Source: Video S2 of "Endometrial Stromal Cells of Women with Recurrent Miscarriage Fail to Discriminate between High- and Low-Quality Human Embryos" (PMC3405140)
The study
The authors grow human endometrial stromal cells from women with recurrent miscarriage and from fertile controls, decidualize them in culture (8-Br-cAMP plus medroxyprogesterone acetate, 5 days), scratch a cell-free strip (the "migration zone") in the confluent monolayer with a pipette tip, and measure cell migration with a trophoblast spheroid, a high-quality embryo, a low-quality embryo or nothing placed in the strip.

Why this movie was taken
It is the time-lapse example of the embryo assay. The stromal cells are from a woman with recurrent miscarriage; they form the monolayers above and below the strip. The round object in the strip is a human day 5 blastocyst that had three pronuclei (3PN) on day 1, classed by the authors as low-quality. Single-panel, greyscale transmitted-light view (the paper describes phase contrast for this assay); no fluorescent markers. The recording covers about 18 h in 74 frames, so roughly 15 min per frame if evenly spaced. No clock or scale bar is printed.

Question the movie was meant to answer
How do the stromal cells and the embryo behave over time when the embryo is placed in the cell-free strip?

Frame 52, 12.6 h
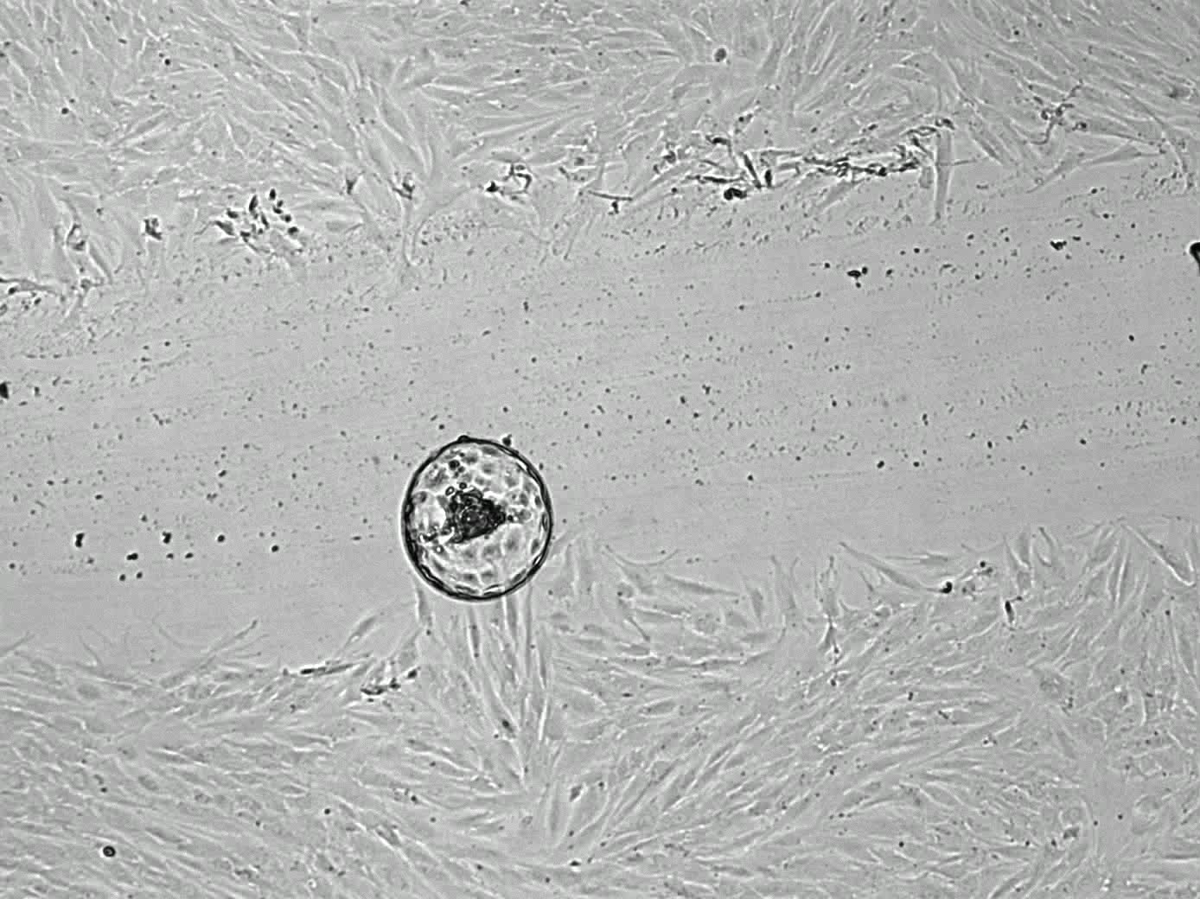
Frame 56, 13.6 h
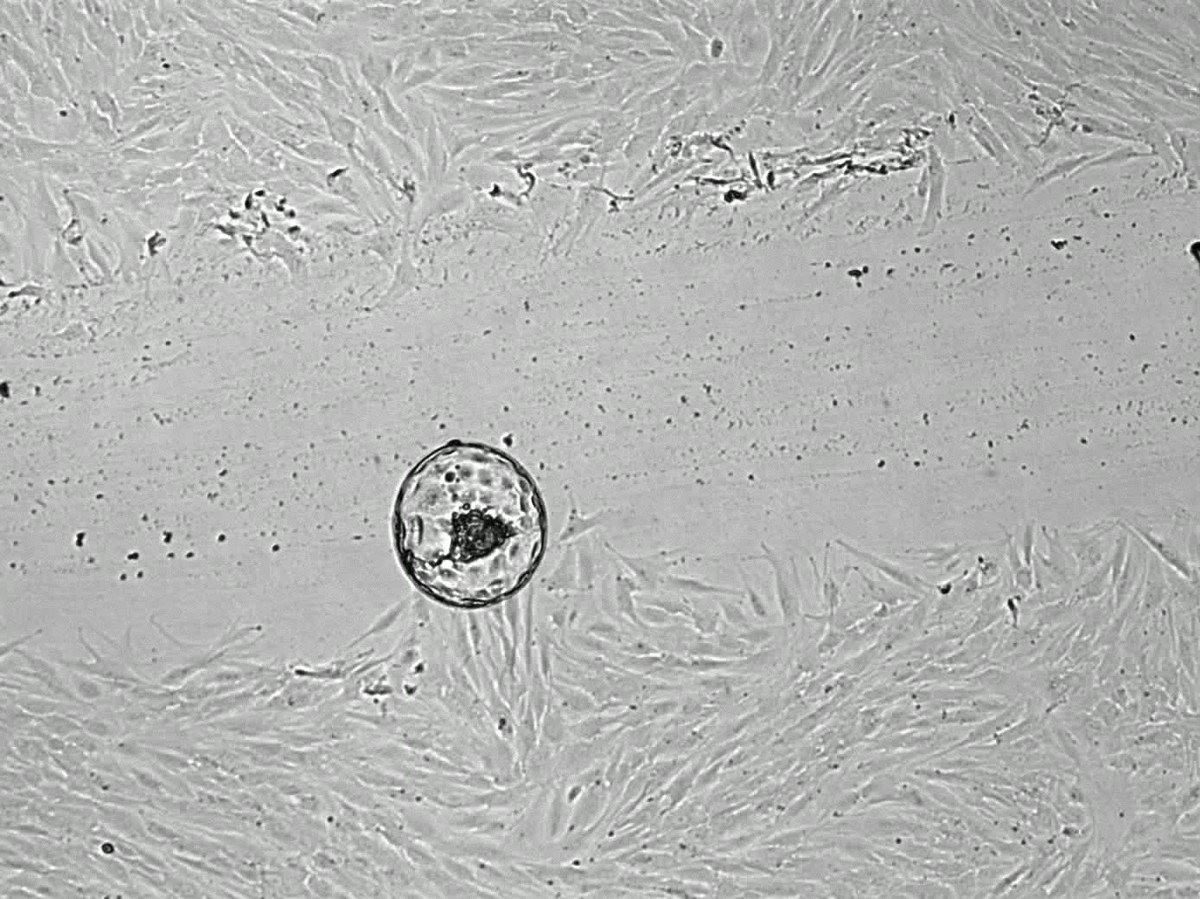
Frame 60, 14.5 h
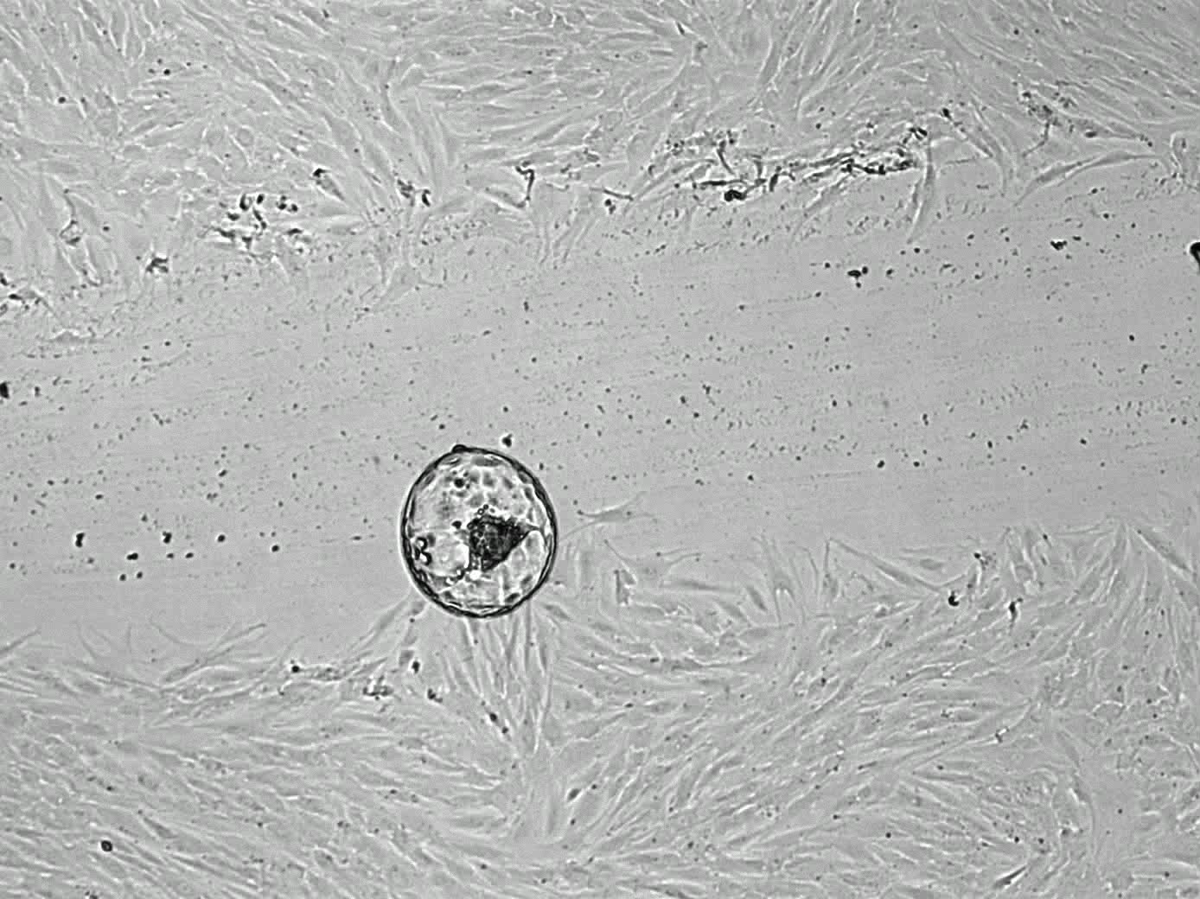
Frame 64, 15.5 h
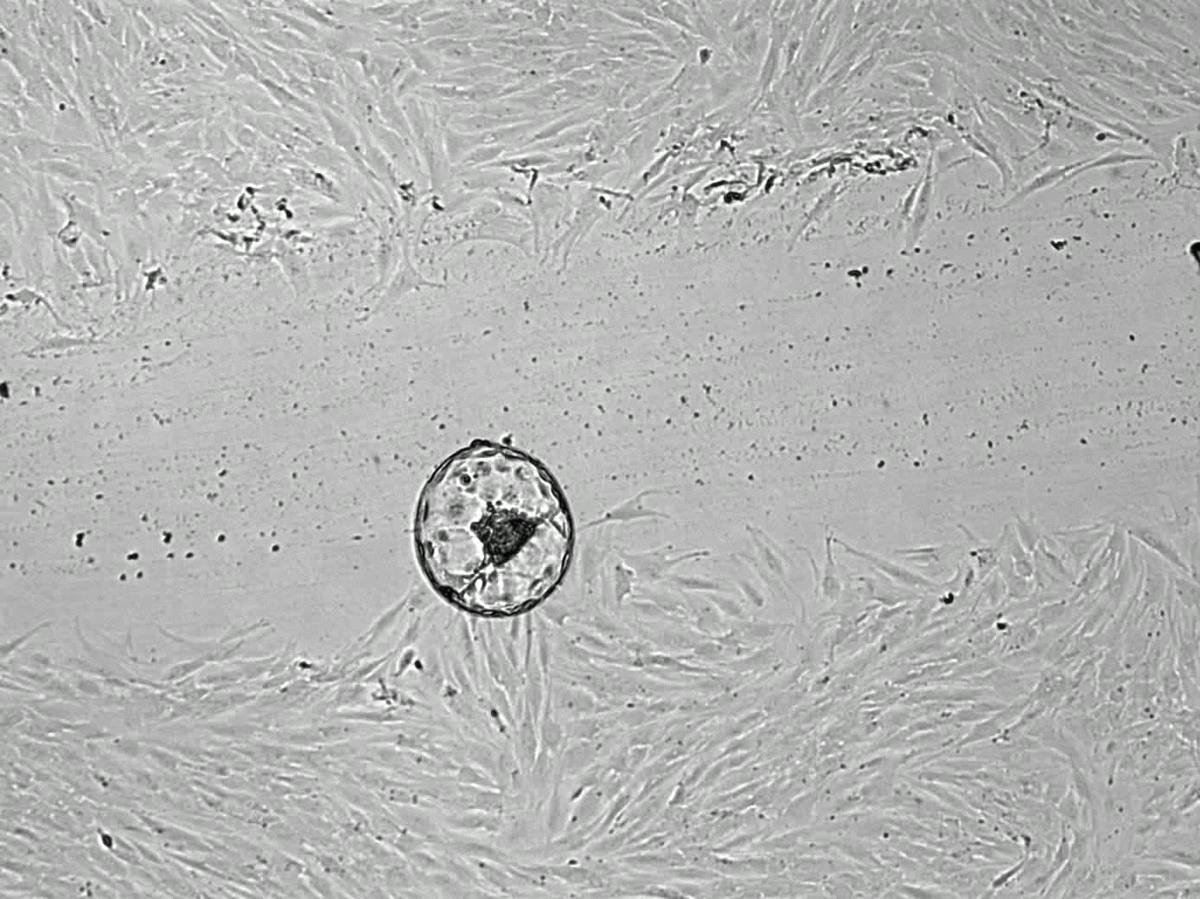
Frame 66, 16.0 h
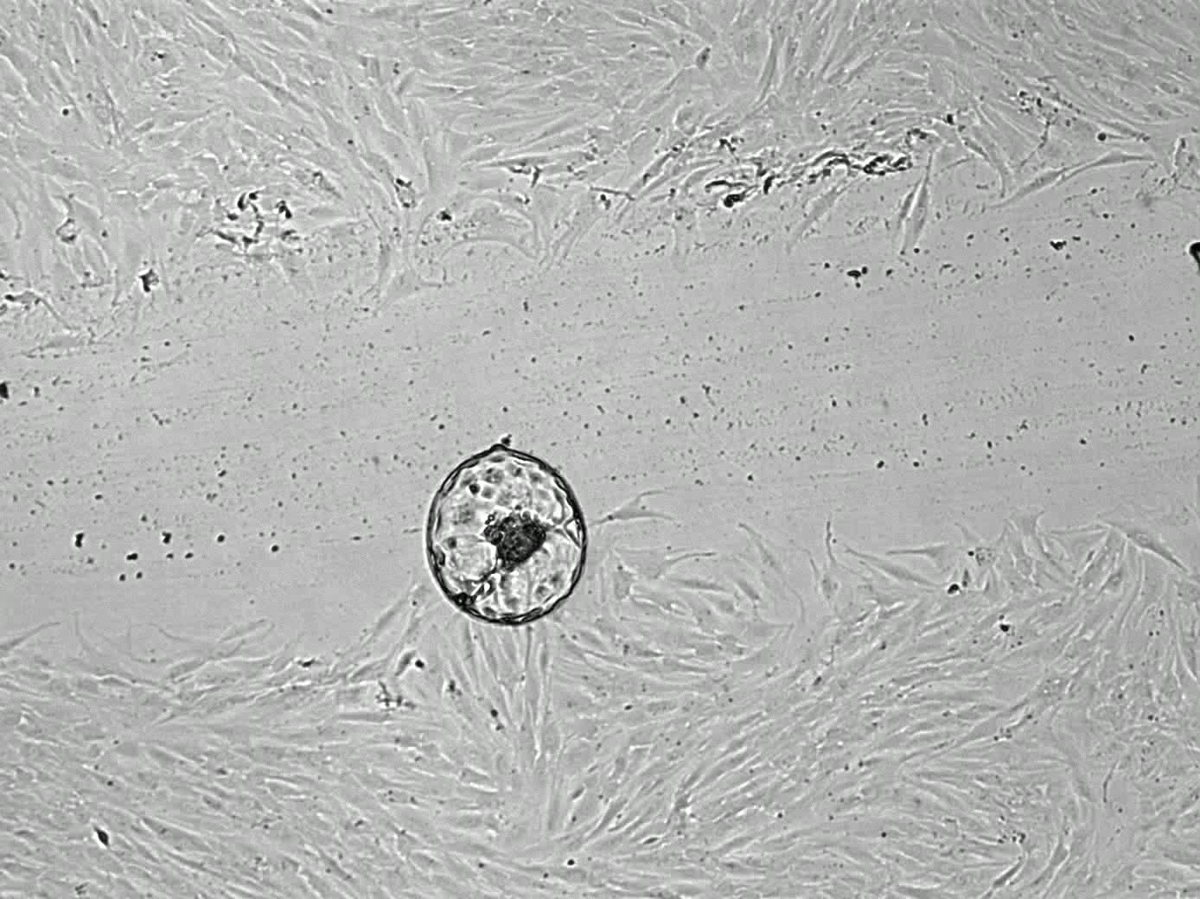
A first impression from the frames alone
A rim bump turns with the embryo and ends at a pointed corner of the outline, a possible zona weak point or pre-hatching site. Seen: from about 11.6 h a dark bump sits on the outline. It is distinct from the debris on the dish, because it passes that debris at 16-17 h and turns with the embryo's strands. By 17.8-18.0 h the outline is peaked at the bump, near one end of the long axis. Inference: pressure in the expanding cavity may be deforming a locally weak wall, as before hatching. A polar body, cumulus remnant or fragment trapped at the zona could also explain it. The notes treat the bump only as a rotation marker and do not ask why the outline is pointed there.

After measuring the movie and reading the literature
A turning rim bump: probably stuck debris
A small dark bump on the edge of one human blastocyst is real and turns with the embryo; at first it looks like one or two small bodies on an unbroken wall, later the wall under it can no longer be made out and the outline is sharper there, and nothing shows that the embryo was about to hatch at that spot.

What cannot be tested comes first: this is one bump on one embryo, with no close-up of its wall, no second embryo movie, and no frames after 18 h. Whether the wall was weak there is therefore open.

The blastocyst swells from about 60 to 87 px in mean radius and becomes oval. The first reader saw a dark bump that turns with the embryo and ends at a corner of the outline. In 27 of 27 frames from 48 to 74 it is the sharpest point on the rim. It moves 53 degrees round the rim while the interior texture turns 50, though the two diverge in the middle of the period, and the dish speck beside it stays still.

What is it? In 12 of 16 frames from 48 to 63 a radial cut shows a dark cap with a separate dark wall line beneath it. Other rim sites showed this in 1 of 783 cases. At frames 62 and 70-72 it resolves into two round knobs. That fits one or two bodies stuck to the surface, such as a polar body, a cumulus remnant or fragments. An earlier knob, seen in frames 12-32, lay at about the place where a speck remains on the dish when the embryo moves off, so loose outside material has a likely precedent; this identity is inferred.

Several measurements go against that reading. In frames 64-74 the wall under the cap is resolved in only 1 of 11 frames. The wall on either side meets at a larger angle than a fitted ellipse predicts in 23 of 27 frames, and at a larger angle than anywhere else far along the rim in 8 of 27, including all of the last five. In simulations a narrow knob leaves this angle unchanged at 41.6 degrees and a 4 px tent raises it to about 52; frames 73-74 give 53-54. The bump is also tallest then. A second knob reaching into the flank window, or a trace slip in frames 71-72, may explain part of this. The long axis pointed to the same sector before the bump was in view, but later turns with it.

Pre-hatching is neither shown nor excluded. No cell is seen outside the wall. The paper reports growth and rolling, and cites this movie in saying hatched blastocysts did not adhere, but does not mention the bump; Figures 4 and 5 do not resolve it. Expansion, hatching and expelled debris are known in human blastocysts. I give attached bodies about 60%, such bodies with mild tenting or elongation about 20%, and true bulging before hatching about 15%.

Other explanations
(1) Weak wall beginning to bulge before hatching, about 15%. For: the last 5 of 5 frames exceed all far sites in flank angle, height 8-9 px in 71-74, bump 0-13 deg from the long axis in 27 of 27 frames (frames are not independent). Against: 12 of 16 early frames show a wall beneath the cap, two discrete knobs, no cell seen outside. (2) Attached body on a generally elongating embryo, with mild tenting or a stiff spot, about 20%. For: the long axis was already at 266-274 deg in sampled frames 32-47, before the bump came into view. Against: this does not exclude a bump already there out of profile, and the axis later turns to 305-310 deg with it. (3) Dish debris or trace error, under 3%: the speck stays put. (4) Zona already lost: the paper's sentence on hatched blastocysts not adhering cites Video S2. If so, no zona reading applies; the movie cannot decide. It overlaps with the others and is not given its own share.

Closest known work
Nearest opened: PMC6334947, time-lapse of 38 thawed human blastocysts with expansion, elliptical outlines and hatching, and sperm heads on the zona; same kind of embryo and expansion; the passages read do not follow a rim bump. PMC8356461 (opened): human blastocysts leave cell debris within the zona; similar material, no outline change. PMC5383253 (opened): mouse '8'-shaped hatching and zona slits, a later stage with real exit. PMC7015891 (opened by keyword, no match; abstract): mouse hatching sites. PMC10310642 (abstract only): expelled debris. Left as new: only this one bump on one 3PN embryo, of unknown identity.

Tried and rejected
Bump as dish debris: rejected, the speck is stationary. Late bump as the same object as the early knob: not supported. Peak curvature as evidence of tenting: rejected, a stuck knob gives it too; replaced by the flank-angle test with synthetic controls. My earlier wording that tenting is confined to frames 73-74 is withdrawn: the angle is above the ellipse in 23 of 27 frames. Roll about a horizontal axis: a first script returned nothing and the roll part was not rerun. Absolute size not given: no scale bar.

